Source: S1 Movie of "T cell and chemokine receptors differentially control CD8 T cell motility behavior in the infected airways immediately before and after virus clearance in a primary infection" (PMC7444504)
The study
The authors transfer GFP-expressing OT-I CD8 T cells, which recognise the OVA peptide SIINFEKL on H-2Kb, into C57BL/6 mice. They then infect the mice intranasally with X31-OVA influenza virus, which carries that peptide. The trachea of the anaesthetised, ventilated mouse is exposed and filmed by intravital two-photon microscopy. They test what chemokine receptor signalling and antigen do to T cell movement on days 6 to 9 after infection.

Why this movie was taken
It shows the T cells in the trachea on two days, day 8 (first half) and day 9 (second half), around the time virus is cleared. The text cites it for normal behaviour, so the mice are most likely untreated controls; the caption does not say. Green is GFP in the transferred T cells. Title cards introduce the footage. Images were acquired at about 1 frame/s; the playback interval, clock and scale are not given.

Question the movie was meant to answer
How do the T cells move and change shape on each of the two days, and do the days differ?

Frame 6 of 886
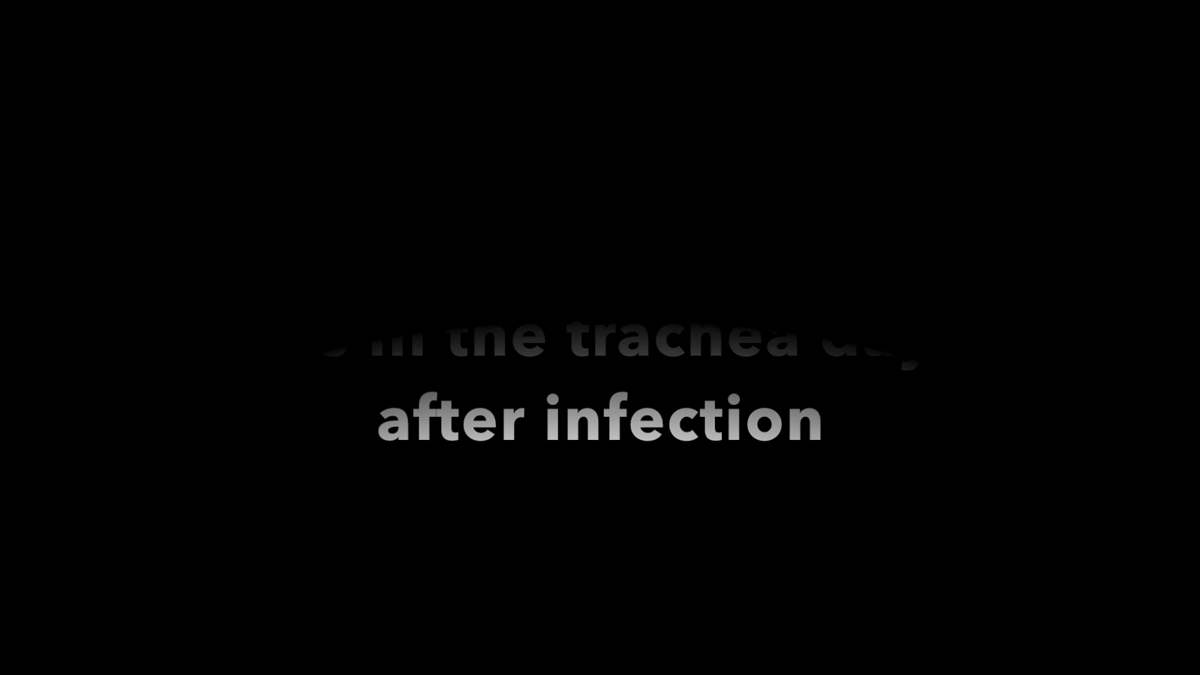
The system is the influenza-infected mouse trachea and the effector CD8 T cells that patrol it. X31-OVA replicates mainly in the airway epithelium, where infected cells can display SIINFEKL on H-2Kb. The transferred OT-I cells recognise that complex through their T cell receptor. From other work, such cells are primed in draining lymph nodes, expand, and reach the airway around days 5 to 7, where they kill infected cells on contact and release interferon-gamma.

To find scarce targets, a T cell crawls: actin polymerisation pushes out the front, myosin contraction pulls in the rear, and integrins and chemokine receptors tune grip, speed and direction. Strong antigen recognition typically rounds the cell and slows or stops it, so shape and speed together hint at whether a cell is searching or engaged. Cytosolic GFP outlines each cell body but does not report signalling or killing.

The comparison is day 8 against day 9, as virus is being cleared. Falling antigen might free cells to move, while fading inflammation might remove cues that drive them.

No tissue or T cell is visible yet; a partly revealed title card names only the trachea after infection, so the cells' starting state remains unknown.

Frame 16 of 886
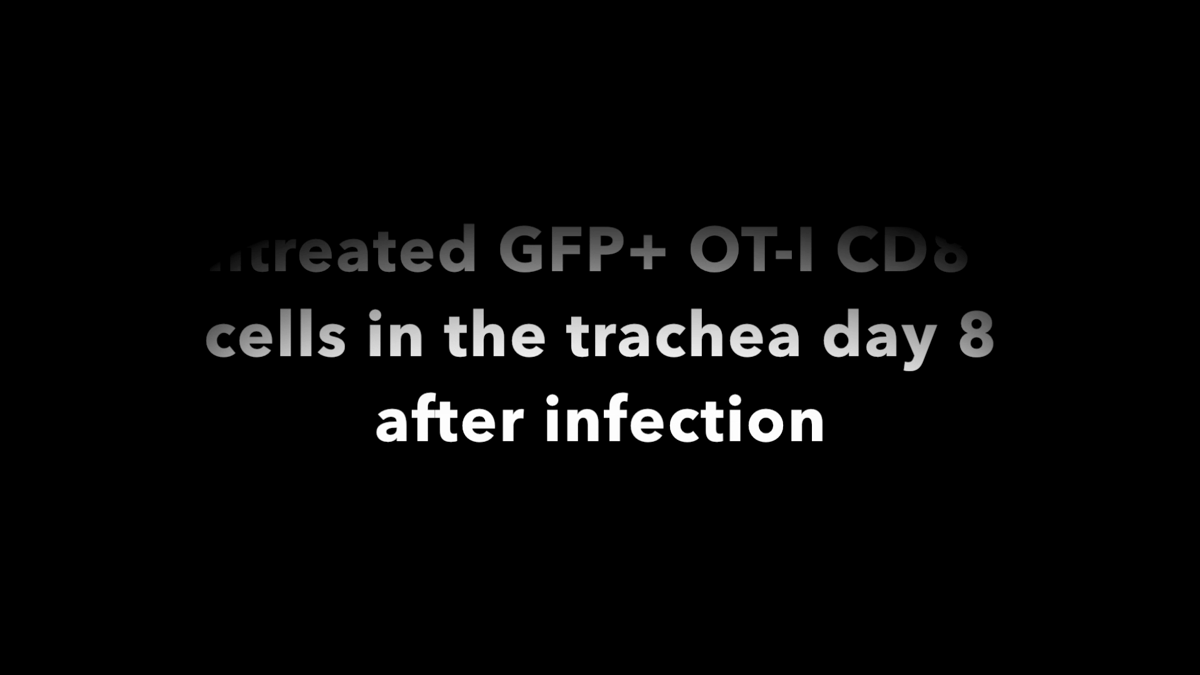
The OT-I cells about to be shown should be moving with their own signalling intact: the card now reads "…ntreated GFP+ OT-I CD8… cells in the trachea day 8 after infection", almost certainly "Untreated". This firms up the background's inference that these are controls. If so, chemokine receptors, T cell receptor and integrins are all free to act, and whatever motion appears is the baseline against which blocking a receptor would be judged.

Day 8 is an informative starting point. In influenza infection generally, effector CD8 T cells are abundant in the airway by then while infectious virus is falling steeply, so these cells probably meet a mixture of remaining infected cells and cleared epithelium. Some could be held by antigen while neighbours keep searching, and variation between cells may matter as much as average speed.

No T cell or tissue has appeared yet, so none of this is tested.

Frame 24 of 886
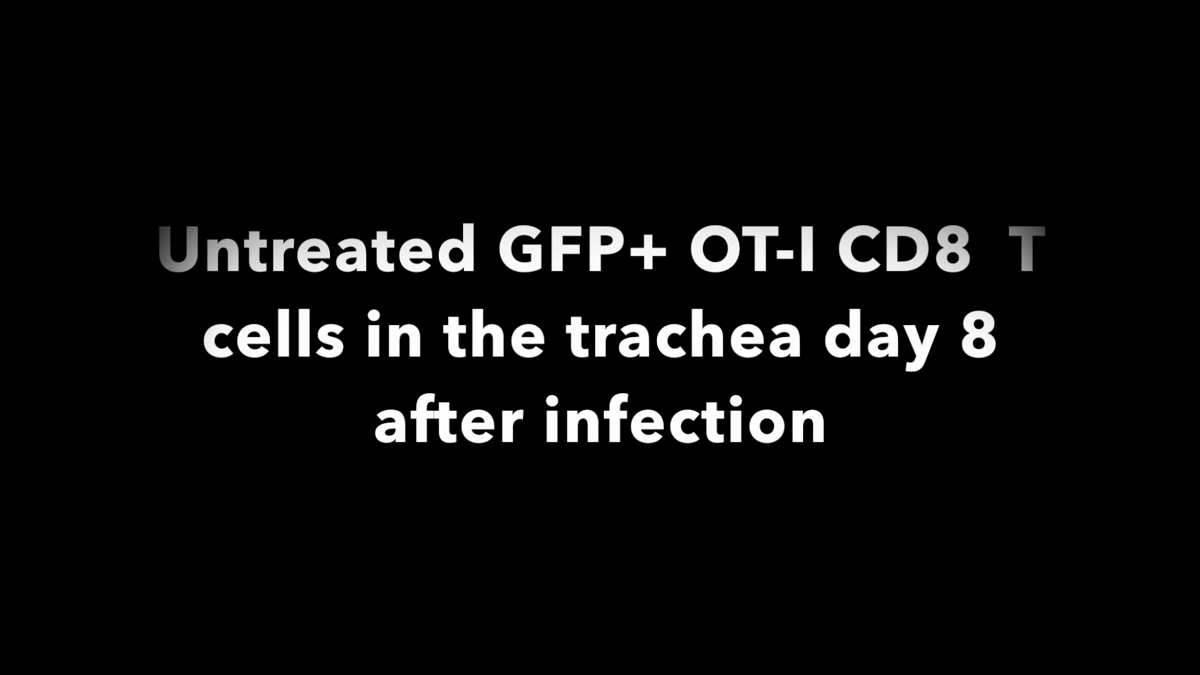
The OT-I cells in the first half are now confirmed as untreated: the card reads in full "Untreated GFP+ OT-I CD8 T cells in the trachea day 8 after infection", so the earlier inference that these are controls holds. No cell or tissue has appeared, and nothing about their behaviour can be read yet.

"Untreated" means that no experimental blocker was given; it does not mean the cells are undisturbed. Each T cell still integrates whatever chemokine, adhesion and antigen signals the infected airway wall supplies, so a slow cell could be held by SIINFEKL–H-2Kb, by strong integrin grip, or by a lack of stimulating chemokine. GFP outlines alone will not separate these causes. Repeated stopping at one spot would fit local engagement, whereas slow movement shared by all cells would fit a tissue-wide change, though neither would prove it.

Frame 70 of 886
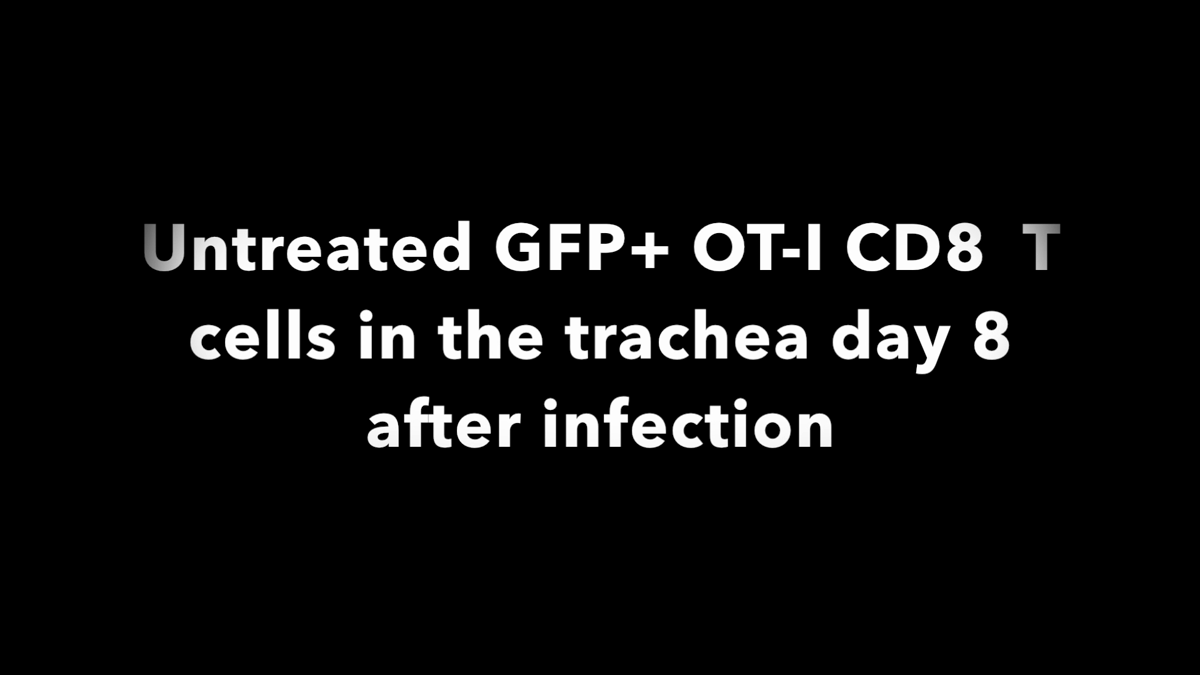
The OT-I cells of the untreated day 8 trachea are still out of view: only the same title card is shown through this interval, so nothing about their speed, shape or antigen engagement can be read, and the day 8 baseline remains untested.

Where the cells sit will matter once they appear. In infected airways generally, effector CD8 T cells occupy both the epithelium, where they can touch infected cells directly, and the collagen-rich layer beneath it, where matrix fibres can guide or confine crawling. GFP alone marks the T cells and not these layers, so a curved or confined path could reflect tissue structure as readily as a response to chemokine or SIINFEKL–H-2Kb.

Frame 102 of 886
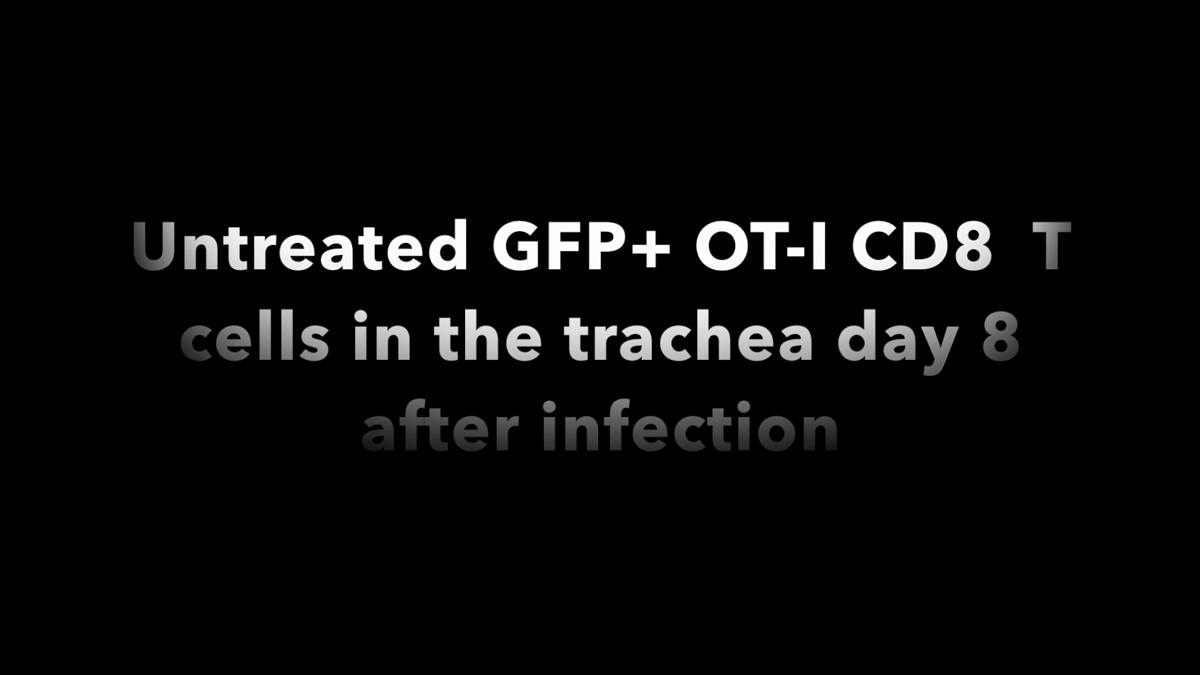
The day 8 OT-I cells have still not come into view: the title card is only now fading, so this interval adds no evidence about how they move, change shape or engage antigen.

Time scale will decide how their first movements can be read. In an earlier study of the same trachea model, OT-I cells averaged only about 2 micrometres per minute on day 7 in untreated mice [PMC5028057], so an average cell would need several minutes to cover its own length, although individual cells can move in faster bursts. The stated rate of about one frame per second may describe the scanning of single optical planes rather than the gap between displayed images. The gap should therefore be judged from how far cells shift between images. Closely spaced images would separate two states a speed value alone would merge: a cell that keeps reshaping without advancing, probably probing or tethered in place, and one that rounds up and goes quiet, which would better fit a stop signal or loss of polarity.

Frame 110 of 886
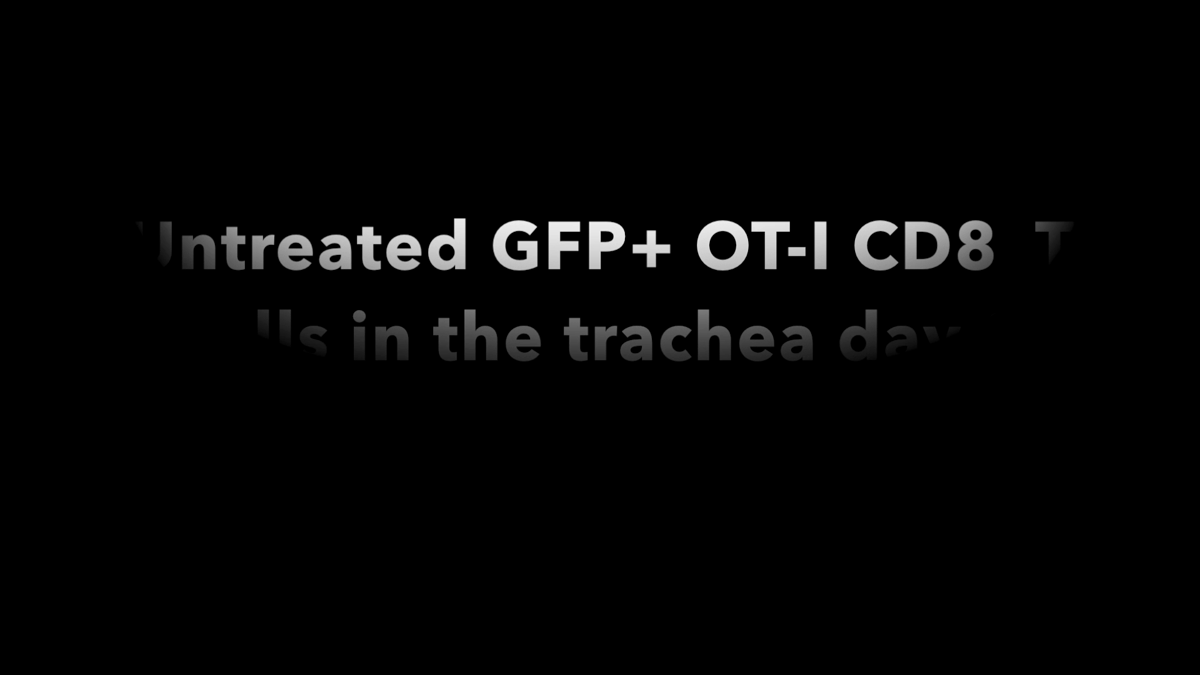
The day 8 OT-I cells remain out of view while the title card finishes fading, so the system shows no change and their motility and antigen engagement are still untested.

When they appear, the GFP+ cells will be only part of the response in this airway wall. In C57BL/6 mice generally, the host's own CD8 T cells recognise influenza peptides such as those from the nucleoprotein and acid polymerase, and they also kill infected epithelial cells. These unlabelled cells would probably remove SIINFEKL-bearing targets alongside the OT-I cells, and they may compete for space and chemokine. An OT-I cell could therefore stop beside, or swerve around, a neighbour that GFP does not reveal, and it could lose its antigen without having killed the target itself.

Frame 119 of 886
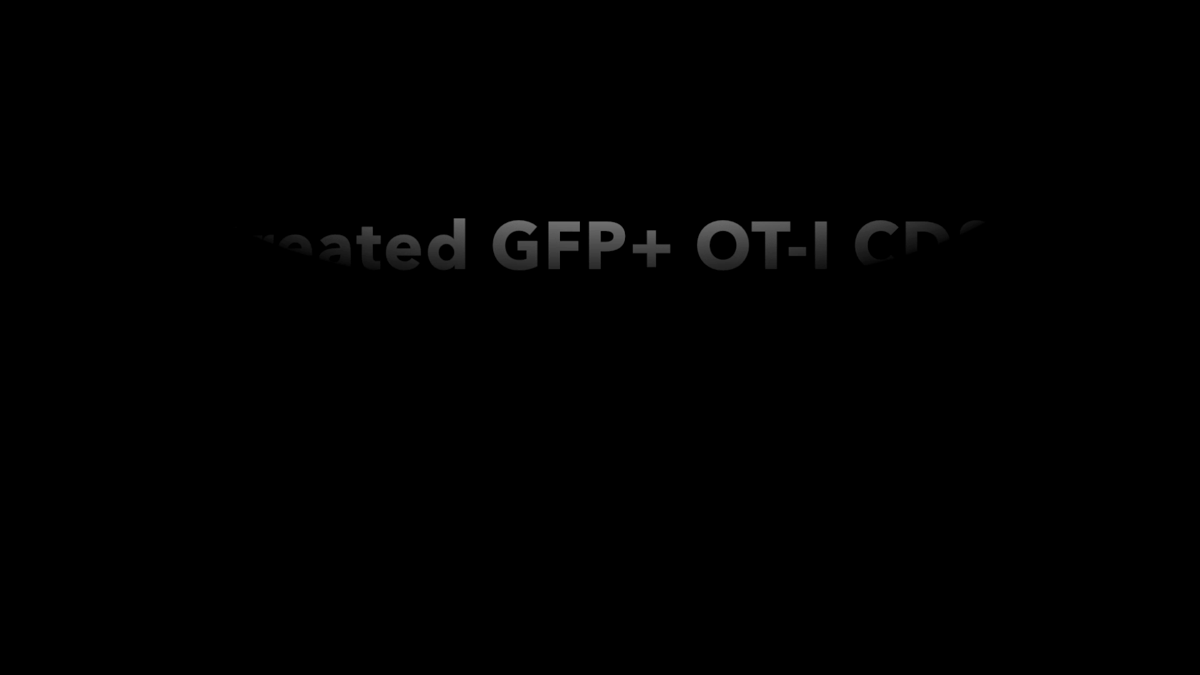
The day 8 OT-I cells are still hidden behind the last of the fading title card, so their movement, shape and antigen engagement remain unread.

One link will complicate the day 8 to day 9 comparison: antigen and chemokine are probably not independent cues here. In infected airways generally, T cells that recognise antigen release interferon-gamma, which makes epithelial and myeloid cells produce the CXCR3 ligands CXCL9 and CXCL10. Clearing SIINFEKL-bearing cells could therefore remove a stop signal and, with some delay, also weaken a signal that promotes movement. Faster cells on day 9 would fit release from antigen while chemokine persists, and slower cells would fit loss of the chemokine drive, but a change in speed alone could not establish either cause.

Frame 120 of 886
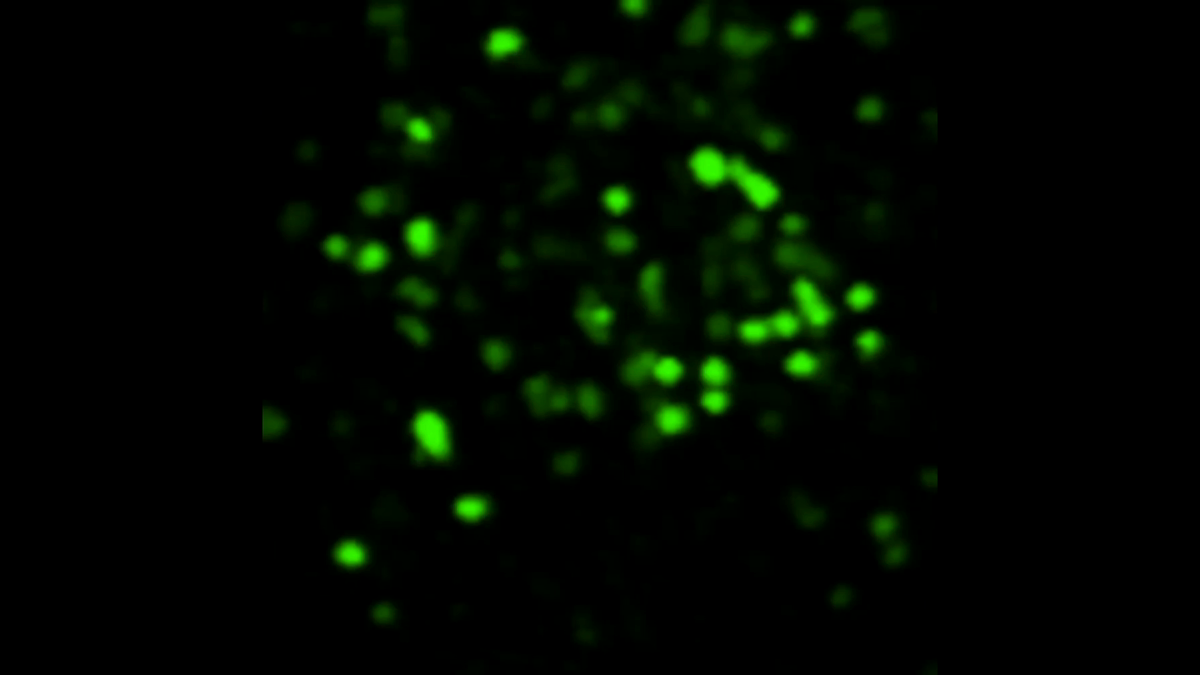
The day 8 trachea still holds a dense infiltrate of OT-I effectors: several dozen GFP+ cells share this one field, crowded in one region and sparse in another. That fits earlier recruitment and expansion, and the patchiness may follow where infection, chemokine or vessel exits were concentrated, though the tissue is unlabelled.

Their shapes are mixed. Many cells are compact and nearly round, while a few are stretched to about twice as long as wide, including one with a narrow extension reaching a rounder neighbour. Elongation suggests a polarised, crawling cell; roundness could mean antigen-induced arrest, a pause, or an elongated cell seen end-on. Several cells touch or overlap, perhaps gathered at a shared target or simply crowded. Dimmer cells probably lie deeper or out of focus rather than in a different state.

A single time point gives no speed, so whether the round cells are stopped remains open.

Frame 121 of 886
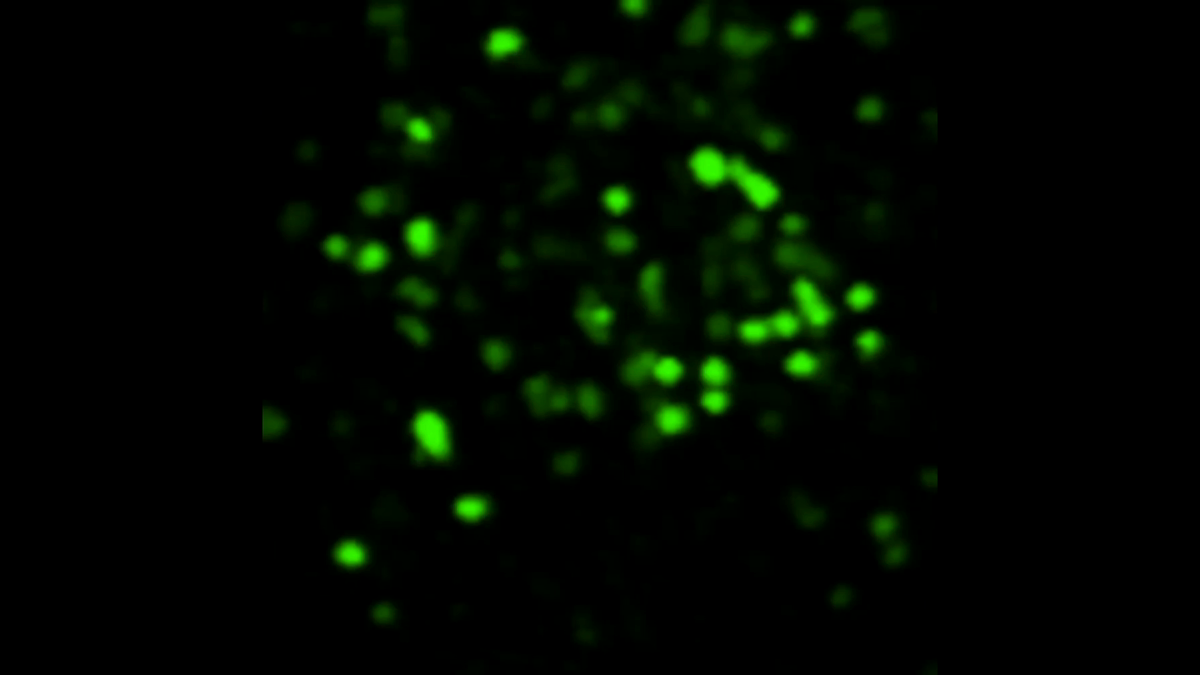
The day 8 OT-I cells show no change over this step because no new observation has been made: frames 120 and 121 hold the same image. Their unchanged shapes and positions therefore say nothing about antigen arrest, and searching and engaged cells would look alike here.

The contact between the elongated cell and its neighbour is equally undecided. The narrow extension could be a leading protrusion probing ahead, a trailing uropod, the rear stalk that still grips while myosin contraction draws it in, or a second cell overlapping the first. The direction the cell body moves next, and whether the outline stays single, should distinguish them.

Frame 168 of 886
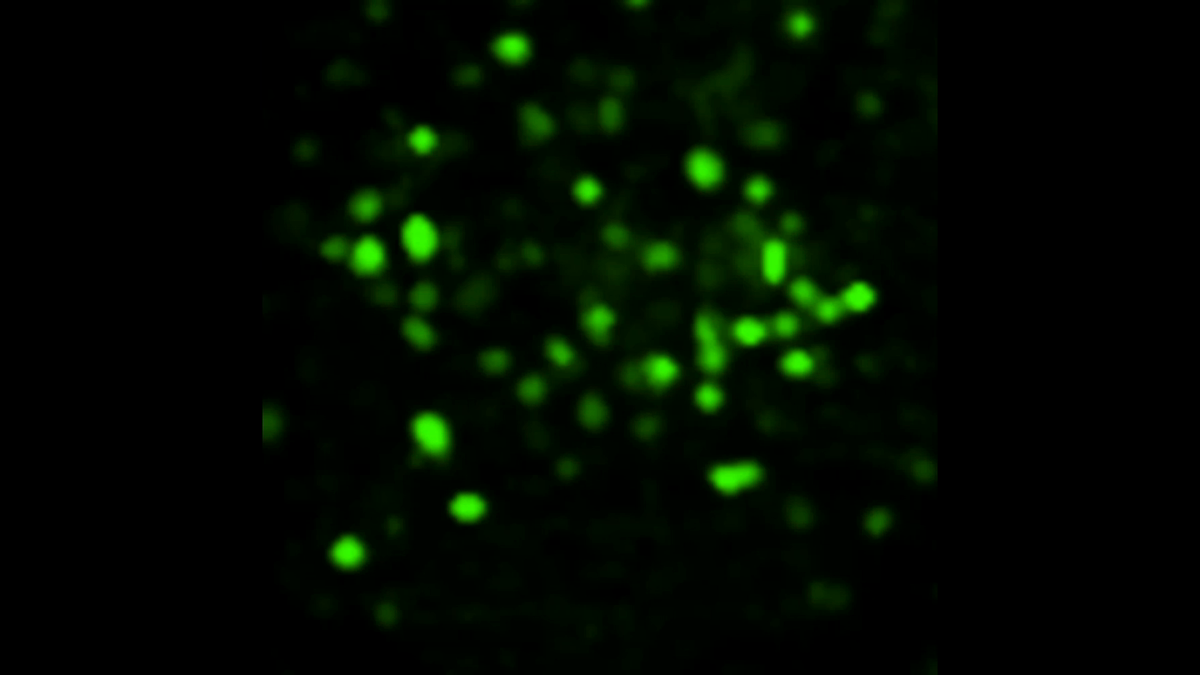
The day 8 OT-I cells split into holders and movers, so the infected airway wall is not imposing one speed on all of them. Several compact cells, including the large round one that the narrow extension had reached, stay within about a cell width. In the crowded region one cell holds its place at first, then elongates past a neighbouring pair and crawls about three cell widths into sparser tissue, briefly trailing a thin process toward its origin, probably a uropod. Its rapid switch fits restored polarity or lost adhesion or antigen contact; GFP cannot say which.

The narrow extension withdraws early. The elongated outline later resolves into two cells: a compact one that stays, and a second that crawls more than two cell widths away. The first shape may therefore have been one cell's probe or two overlapping cells.

The pace revises the time scale. A new image appears only about every four frames, and the first mover gains up to about one cell width between images. One second per image would be implausibly fast for a T cell, so images are probably tens of seconds or more apart. The holders' stillness would then last minutes and is more meaningful, though antigen engagement remains only one explanation.

